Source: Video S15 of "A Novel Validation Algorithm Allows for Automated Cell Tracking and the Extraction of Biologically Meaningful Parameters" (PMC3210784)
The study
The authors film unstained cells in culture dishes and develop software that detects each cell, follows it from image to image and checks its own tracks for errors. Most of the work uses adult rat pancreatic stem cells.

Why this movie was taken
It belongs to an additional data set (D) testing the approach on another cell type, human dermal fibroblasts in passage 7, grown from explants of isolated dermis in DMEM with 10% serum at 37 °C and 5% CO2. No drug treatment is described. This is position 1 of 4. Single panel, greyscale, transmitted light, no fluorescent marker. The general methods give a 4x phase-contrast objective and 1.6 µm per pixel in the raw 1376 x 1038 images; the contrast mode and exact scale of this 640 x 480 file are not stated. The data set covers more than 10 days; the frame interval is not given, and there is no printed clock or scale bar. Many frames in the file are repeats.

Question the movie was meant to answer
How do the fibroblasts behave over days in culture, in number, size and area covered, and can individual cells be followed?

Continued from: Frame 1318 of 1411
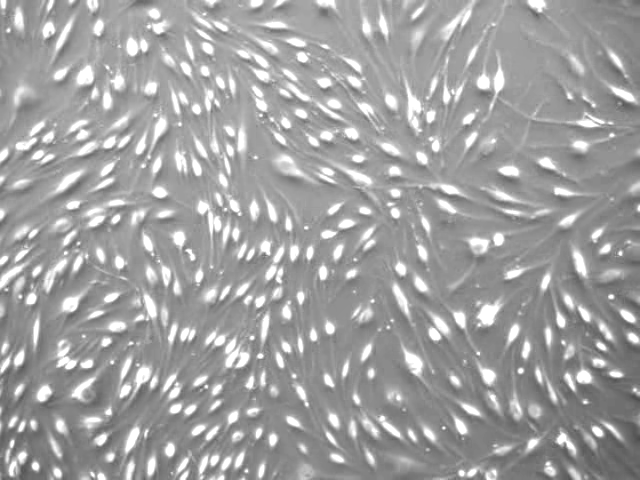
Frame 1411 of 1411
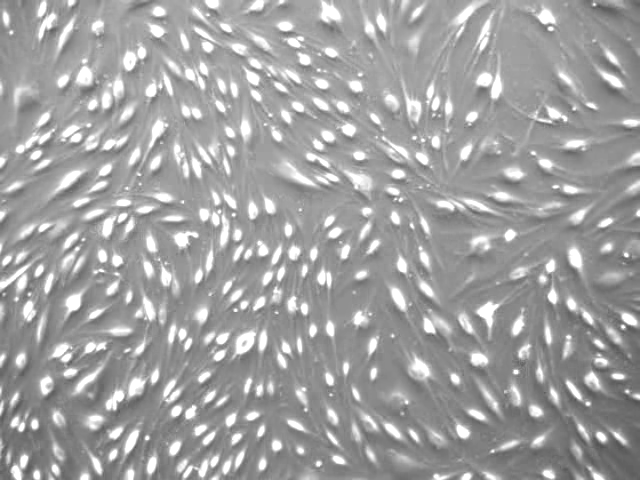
The fibroblasts end the movie crowded, with neighbours regrouping inside the lower-left loop while its curved flank persists. In the close-up, a bunch of small, touching bodies tightens, then fans into short, roughly parallel spindles, probably a passing crowd, though recent daughters may be among them. Above them, a compact cell quickly stretches into a long spindle and holds that shape, as expected when adhesions form at both ends. A long thread along the loop's inner edge shortens to a kinked remnant, fitting tail retraction. The cell at the loop's centre is still there.

A round cell meets a small curved body and becomes ragged; respreading, overlap and blebbing all remain possible. A bright cell now occupies the faint disc's site, so lysis there is unproven.

Visible cells are now roughly three hundred and fifty, equivalent to about three net doublings, although migration across the field edges also counts. Number hardly changes over this interval, and average movement is down to about a quarter of its early value even though open substrate remains at the upper right. Crowding or changed medium could cause this. Bodies are mostly shorter than at the start. Isolated cells remain followable, but overlap obscures identities in the crowd.

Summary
Dermal fibroblasts crawl by protruding, adhering and contracting, while serum is known to promote their migration and division. At frame 1, some forty-five polarised spindles lay scattered on bare substrate. By frame 181 they formed transient chains, and by frame 535 about a hundred and fifty visible cells were curling into arcs and loops. These widened into streams several cells wide by frame 712, probably because neighbours deflect and guide one another. Routes kept changing: a spoke-like hub formed, then became a through-route by frame 1318.

Division probably drove much of the growth. Cells rounded, became two bodies within a few frames and respread as two spindles beside the main chain (about frames 115-140), at the lower left (529-547 and 829-859) and at the lower right (1114-1177). Rounding was not always mitotic, since some cells simply stretched out again. Growth and movement then faded together: numbers nearly levelled after about frame 1120, and average movement fell to about a quarter of its early value. By frame 1411 roughly three hundred and fifty cells were visible, with space open at the upper right. Real times are unknown because the frame interval is not given.

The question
The movie answers it partly. Number clearly rises, from about forty-five to roughly three hundred and fifty, or about three net doublings, with migration across the field edges uncounted. Most of the rise comes before frame 1120. Visibly covered area rises about tenfold, from near 4% to somewhat over 40%, most on the left; thin lamellae are missed, so true coverage is higher. Bright cell bodies become shorter and rounder, from nearly four times as long as wide at frame 181 to about twice at the end, but true spread area is not measurable and large cells remain. Isolated cells can be followed, as can several complete divisions. In crowds (frames 1120-1411), overlap hides identities. No tracks are drawn, so the movie cannot show the software's accuracy.

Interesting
1. Growth and movement both fade before the culture is confluent, and cells slow as much on the sparser right as on the crowded left. Rounding and cleavage take a similar few frames early and late, so a changed frame interval is unlikely to explain it. Contact is known to slow fibroblasts [PMC10889191], but spent medium or senescence would also fit. I am confident of the slowing, not of its cause. Refeeding, or clearing a strip of cells, with EdU labelling would separate these.

2. Both lower loops form around a flat cell that stays at the centre to the end of the movie (from before frame 450 to 1411) while members of the loop change. These cells become compact instead of leaving. They may organise alignment, or may simply be stranded where streams meet. I am sure of the association only. Ablating such cells, or adding patterned obstacles, and measuring alignment would test it.

3. Round cells have different fates: division, respreading or long persistence. The cell at the centre of the lower-right loop is flat until about frame 535, a ball from about 640 to 1150, then oblong and briefly two-lobed before becoming one plump cell with processes. A large, sometimes hollow-looking cell in the diagonal stream also reshapes repeatedly without clear daughters (frames 841-1411). They were probably alive throughout; failed cytokinesis or arrest is my guess. A histone reporter with p16/p21 staining would show whether they are binucleate or senescent.

